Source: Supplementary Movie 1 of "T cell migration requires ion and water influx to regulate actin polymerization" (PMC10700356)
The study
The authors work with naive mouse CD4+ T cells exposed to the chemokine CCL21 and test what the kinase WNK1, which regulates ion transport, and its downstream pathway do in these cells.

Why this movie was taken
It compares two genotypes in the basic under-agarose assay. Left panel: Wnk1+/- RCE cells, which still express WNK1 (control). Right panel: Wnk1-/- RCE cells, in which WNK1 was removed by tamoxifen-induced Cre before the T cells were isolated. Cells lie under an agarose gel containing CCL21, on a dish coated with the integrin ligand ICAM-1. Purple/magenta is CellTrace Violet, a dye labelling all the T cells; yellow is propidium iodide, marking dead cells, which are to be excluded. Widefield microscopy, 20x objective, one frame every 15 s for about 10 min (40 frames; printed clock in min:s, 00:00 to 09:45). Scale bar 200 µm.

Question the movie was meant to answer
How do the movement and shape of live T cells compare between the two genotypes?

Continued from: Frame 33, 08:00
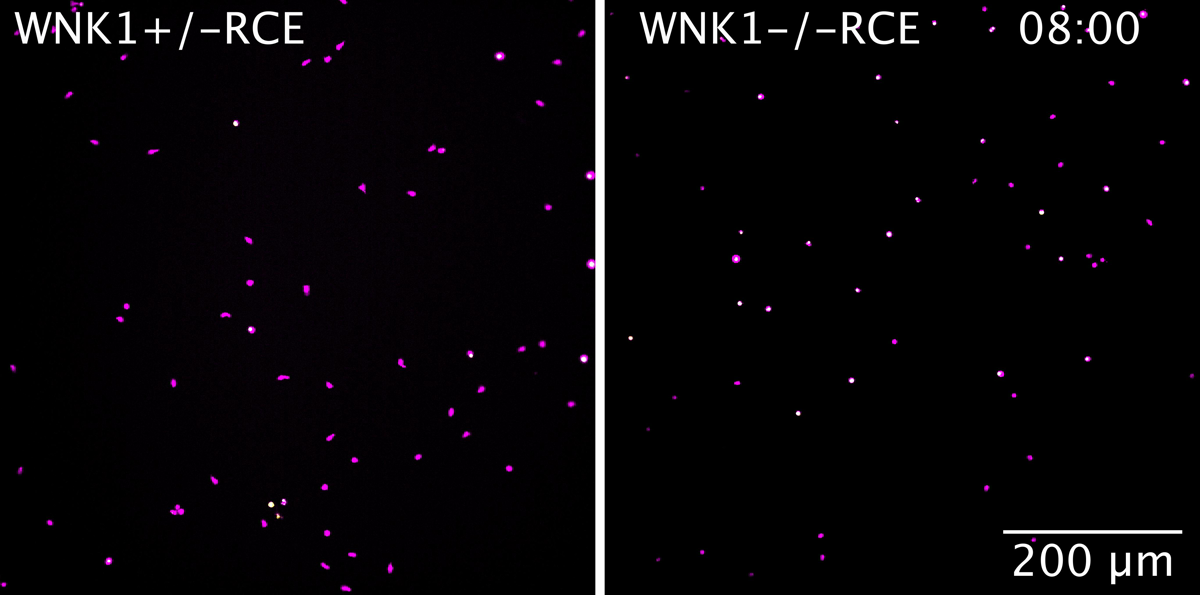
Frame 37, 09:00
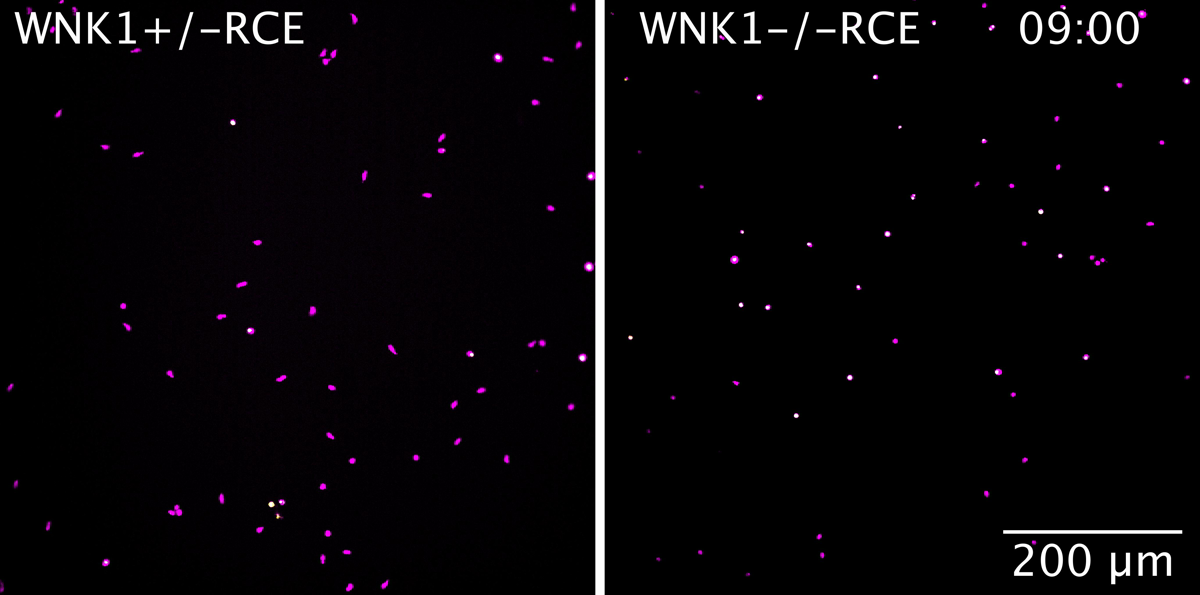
The control cells are still switching between compact and polarised states, and one shows polarity appearing before much travel. The round live cell beside which a neighbour once slid, nearly stationary since it rounded up by 01:30, first hardly moves, then elongates from about 08:45 as it creeps sideways, covering about 9 µm. Even a pause of some seven minutes is therefore reversible; actin growth probably becomes confined to one side before myosin draws the body after it. Several already polarised cells travel 13–18 µm broad end first with narrow ends trailing, while one that repeatedly shortens and re-elongates zigzags about 25 µm. The long cell that was stuck earlier stays put, still reshaping without progress.

One control cell slides around a propidium iodide-positive cell without being trapped. Elsewhere two cells join a slower third from different sides, probably by chance; attraction cannot be excluded from one meeting.

Most live WNK1-deficient cells remain compact and shift 6 µm or less, matching propidium iodide-positive neighbours. The steady crawler adds about 9 µm. A slower one reaches two live neighbours, so mutants also meet, only slowly. The elongated cell still swings its axis with little travel, so polarity can persist without effective locomotion.

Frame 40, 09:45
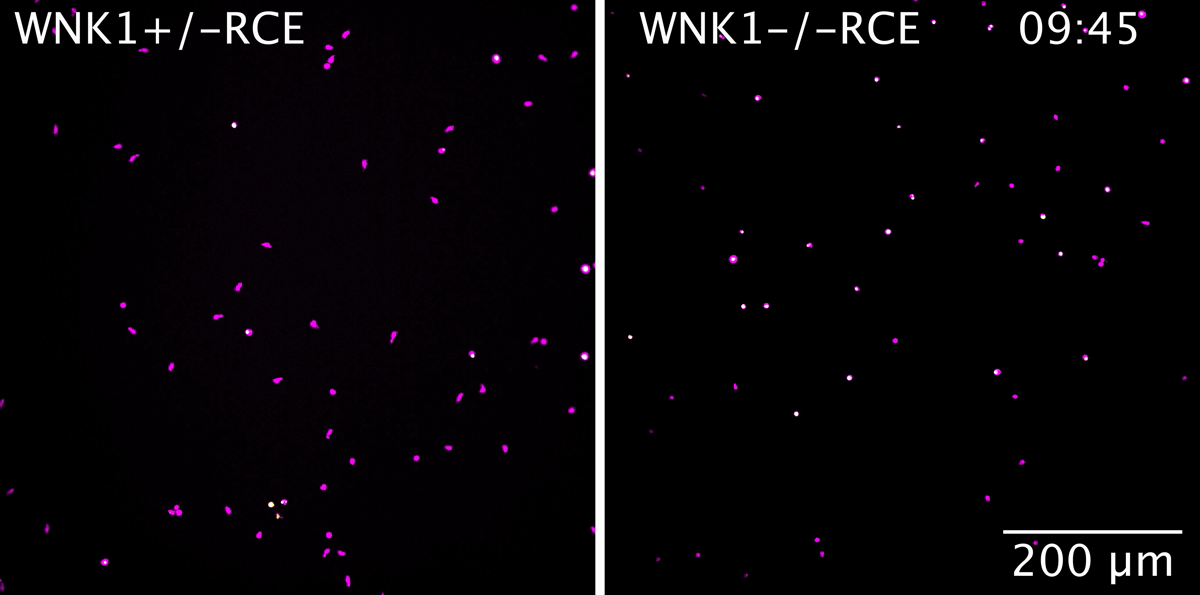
The control cells are still crawling at the end of the movie. Rounded cells rarely move more than 5 µm in a minute and elongated ones usually do, yet a long shape is neither strictly needed nor enough. One blocky cell advances steadily by about 15 µm, so its front–rear polarity is probably molecular rather than obvious in its outline. Another bends through a crescent, swings its long axis and covers about 13–15 µm, ending broad end first with a narrow tail; actin growth probably moved to a new side before the rear followed. A third swings and turns triangular without travelling. Of the three cells that converged, two stay touching while the third has begun to move off. The cell that had long been round stays elongated and creeps about 5 µm; other round cells and the older cluster hardly move.

Live WNK1-deficient cells remain mostly compact and shift about 5 µm or less, within the range of dead cells, while the steady crawler adds about 8 µm. Across nearly ten minutes, WNK1 loss leaves live cells rounder and much slower: median net displacement is about 18 µm against about 60 µm in controls. Earlier work found more, not less, LFA-1 adhesion without WNK1 [PMC7591260], so failed release is one possibility; ion and water movement and actin growth need other experiments.

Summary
Naive CD4+ T cells confined beneath agarose sense CCL21 through CCR7, which in T cells generally activates LFA-1 to grip ICAM-1, drives actin growth in front and leaves myosin to pull in the rear. About half of the live control cells are already clearly elongated at 00:00, and controls crawl until 09:45 with no shared direction, which fits CCL21 stimulating motility without steering it. They are a mixed population: the median one-minute displacement is about 8 µm, nearly 40% of one-minute steps are 10–25 µm, and a similar share are under 5 µm. The active ones match the roughly 14 µm/min reported for polarised, adherent human naive T cells on ICAM-1 with CCL21 [PMC10562802]. They stall and restart (04:00), fork and turn (06:00), and stretch then retract their rears (07:00); one that rounded up by 01:30 repolarises only near 08:45. Most contacts are brief, but a three-cell cluster stays put throughout.

Most live WNK1-deficient cells remain compact, with a median one-minute displacement of about 2–3 µm, no more than dead cells. A subset is different: about ten of 24 followed through most of the movie end more than 25 µm from their start, whereas no followed dead cell did. One travels nearly 90 µm along a smooth path at 8–12 µm/min, and one elongated cell covers about 24 µm in the first 90 s, then mostly turns on the spot. The group shows no general recovery.

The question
Live WNK1-expressing T cells are faster, more elongated and more changeable in shape; live WNK1-deficient cells are mostly rounder and slower. The movie answers clearly for the direction of the speed difference: net displacement over ten minutes has a median of about 60 µm in controls and 18 µm in mutants, against 6–9 µm for dead cells. It answers partly for shape: half to two-thirds of controls but only about 10–30% of mutants are clearly elongated in the frames compared, though the mutants' small images may hide fine protrusions. Excluding propidium iodide-positive cells does not remove the difference. This is one field per genotype, so effect size is uncertain, and it cannot show which WNK1-dependent step fails. Earlier work reported increased LFA-1 adhesion to ICAM-1 and reduced chemokine-induced migration without WNK1 [PMC7591260], so poor release is as worth testing as poor protrusion.

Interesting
1. Some WNK1-deficient cells travel slowly but persistently and nearly straight while others stay put. Crawlers may retain WNK1 protein or use a WNK1-independent route. I am sure of the variation, unsure of its cause. Test: track single cells, then stain them for WNK1 and phosphorylated OXSR1.

2. Elongation usually goes with travel in controls, yet some control cells bend and swing without travelling (08:00), a blocky cell advances steadily (09:45), and an elongated mutant cell turns in place after its first 90 s. Protrusion and traction may be separable. The behaviour is clear, the mechanism a guess. Test: image actin and cell–substrate contact while varying ICAM-1 or blocking LFA-1.

3. About half of WNK1-deficient cells but only a sixth of controls are propidium iodide-positive from the start. WNK1 loss may reduce survival, but handling could contribute. Live mutants also look smaller, but dead cells are smaller in that panel too and its background is displayed differently, so the movie does not establish a volume effect. Test: measure viability and volume in suspension before plating, then three-dimensional shape under agarose.

